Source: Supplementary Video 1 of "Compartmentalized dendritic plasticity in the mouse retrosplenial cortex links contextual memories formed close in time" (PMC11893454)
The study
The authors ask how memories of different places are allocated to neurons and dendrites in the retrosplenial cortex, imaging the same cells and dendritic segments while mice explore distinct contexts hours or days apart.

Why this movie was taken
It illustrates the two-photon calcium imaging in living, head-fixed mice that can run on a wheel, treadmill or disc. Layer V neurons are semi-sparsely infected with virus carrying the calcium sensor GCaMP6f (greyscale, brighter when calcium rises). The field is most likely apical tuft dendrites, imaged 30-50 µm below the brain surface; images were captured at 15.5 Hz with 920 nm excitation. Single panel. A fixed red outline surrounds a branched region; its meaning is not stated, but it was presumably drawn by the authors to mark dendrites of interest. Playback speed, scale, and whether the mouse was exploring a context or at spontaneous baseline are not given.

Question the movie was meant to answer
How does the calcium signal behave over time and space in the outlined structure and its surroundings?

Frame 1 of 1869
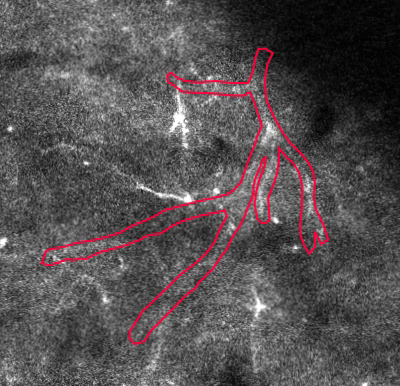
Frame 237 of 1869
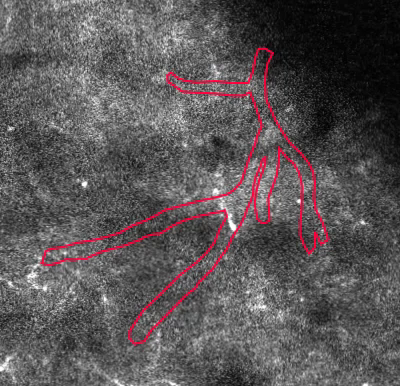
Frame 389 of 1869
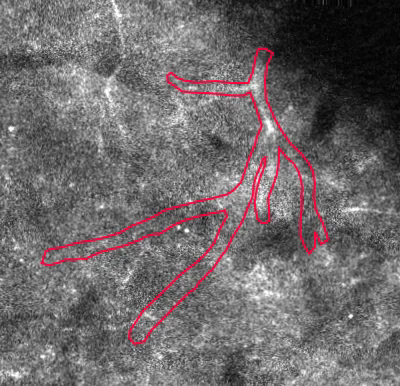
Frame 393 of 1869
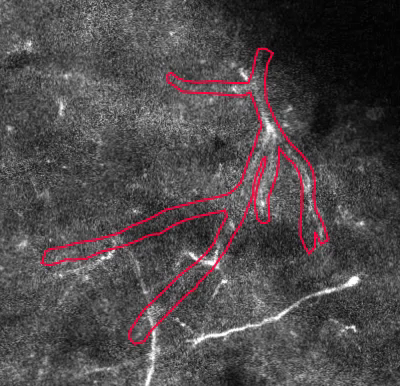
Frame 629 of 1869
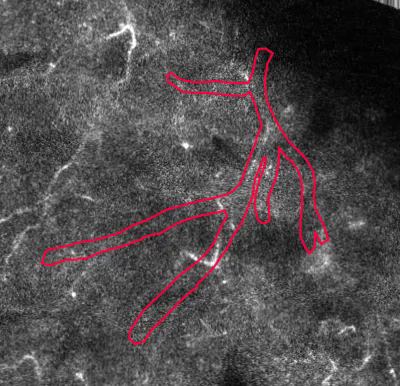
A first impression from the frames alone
The same group of unrelated-looking neurites is lit at the start and again about 1100 frames later. Seen: at frame 1 and again at frame 1101 the same thin process with a bright end, the same vertical process below the tree and a spot close to the short-branch tip are bright while the outlined tree is quiet. The spot's position matches only approximately. They are mostly dark in the sampled frames between. The branched piece near the side-branch tip is bright at frame 1 but absent at 1101, so a simple return to the same depth does not explain everything. Inference: this could be a recurring group of co-active neurites, the kind of unit a memory-allocation study would look for, or several branches of one cell. The rival is a small depth shift that exposes the same slightly different plane twice.

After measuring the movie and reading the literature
Scattered dendrite pieces that light up together
In one movie of a living mouse brain, four separate-looking nerve-cell pieces light up together in four episodes, probably because they are branches of one cell crossing the imaged plane, although no anatomy links them.

Whether these neurites belong to one cell cannot be settled: there is no depth stack, soma or trunk, and only one movie. What can be seen is their timing.

The reader's observation holds. Opening frames overlaid on frames 1097-1109 place four pieces on the same pixels: a thin process, a far piece in line with it, a vertical process and a spot. The first two may be one process, so three to four pieces are independent. All four are lit in all four main episodes: the opening, 149-157, 693-701 and 1089-1117. The two middle episodes were not used to draw the regions, and in each of them all four exceed every null window.

Several results weaken the grouping. In two further weak events only some members respond. With the large event and opening removed, correlations between pieces are 0.22-0.43, against 0.91-0.95 within the outlined tree, and 5-11% of random distant pairs do as well. The pieces have few, dim events, so noise explains part of this, but one corrected pair still reaches only 0.48 and the vertical process cannot be corrected.

Timing favours one source. Correlation peaks at zero lag, and in the large event the thin, far and spot traces rise and peak together and fall similarly. Five neighbours lit in that event stay below threshold in the smaller ones. None of 125 patches outside the set joins both middle episodes, although only two of ten inside do, so that test is insensitive.

A changed depth is unlikely but not directly tested. Stable puncta are near normal in each episode and the background is normal in the three smaller ones. Puncta do dim just before the large event, and background correlation falls during it.

The most likely account, inferred at about 0.65, is branches of one cell crossing the plane. Such co-activity is known, and the source paper merges correlated regions for this reason, plotting a six-region example. A recurring group of different cells, at about 0.22, is not excluded.

After frame 1117 the vertical process stays bright while the others fade. A new fork suggests an overlapping process; sustained activity in one tuft branch is the alternative, and is already described elsewhere.

The co-lighting is real in this movie. Its cause is untested, a memory-related ensemble is not shown, and nothing beyond one new instance of a known pattern remains.

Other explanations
1. Different cells forming a recurring ensemble: about 0.22. For: partial events, modest correlations, no anatomical link. Against: zero lag and shared waveforms of thin, far and spot. Not excluded.

2. Depth shift exposing one plane repeatedly: about 0.05. No depth stack, so untested directly. Against: 32 stable puncta stay at 1.07, 1.03, 1.03 and 0.94 of median in the four episodes; background correlation is normal at 1-21, 141-165 and 685-705 (0.73-0.76; median 0.737) and shifts are zero in 467 of 468 frames; frame 1 background does not resemble 1089-1113 beyond chance (0.045, 0.066, -0.006; null 95th percentile 0.054, 99th 0.149). For: one of those three exceeds the 95th percentile; background correlation falls to 0.66-0.73 at 1089-1121, possibly from bright processes; puncta dim to 0.77 at 1061-1085, just before the burst, when the set is dark. The puncta test was not calibrated with a known depth step.

3. Chance overlap of unrelated neurites: about 0.08. Members are above 2.5z in 2-5% of frames. Pixels common to the three smaller events: 402 in 3 components of 25 px or more, against a 99th percentile of 155 px in 336 random triples, maximum 1019. The events were chosen from the thin trace, so its own 227 px are not independent.

4. Splicing or repeated frames: no duplicates, and other neurites differ between episodes.

5. Spread from the outlined tree: its long branch is also lit at 149 and 693, but its root is dark at frame 1 (z 0.2) and the branch has events of its own.

For the vertical process's late activity: an overlapping second process (a fork appears, the top shifts from x=253 to 249.5, and the lower part doubles while the upper part dims) or sustained activity of one branch. Not separated.

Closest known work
Nearest, PMC6974354 (opened, passages): tuft branches of one layer 5 neuron in one field co-light, r=0.92, branch-specific transients under 3%. Differs: V1, and branches belong to known neurons.
PMC11893454 (source, opened): merges correlated ROIs as one dendrite; does not describe this group.
PMC6821494 (opened, passages): most dendritic transients coincide with global events, and layer 5 tuft branches can show branch-specific sustained activity for up to seconds after them. Same as the late vertical process if that is one branch; motor cortex, contiguous dendrite.
PMC12121936 (opened, passages): one structure can appear as far-apart ROIs, grouped by correlation; CA1 axons.
PMC11677229 (opened, passages): segments tufts by correlation and reports tuft-wide spikes; barrel cortex.

Left as new: only this unreported group in one retrosplenial movie.

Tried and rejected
All-or-none lockstep: withdrawn, because 2 of 2 weak events are partial. Correlation as proof of one cell: withdrawn, because random distant pairs reach the same values in 5-11% of cases and the tree control is far higher. Noise-corrected correlation: usable for 3 pieces, not the vertical process. Everything lit at 1101 as one group: rejected; five non-members stay below 2.5z in the three smaller episodes. Faint members at y~250 and x~165: at 149 and 693 they rise with p 0.012/0.000 and 0.037/0.019 but often miss threshold; left uncertain. Depth shift: not supported by indirect tests, not directly testable. Duplicated frames: none. Scale and playback speed unknown, so no micrometres or seconds are given.

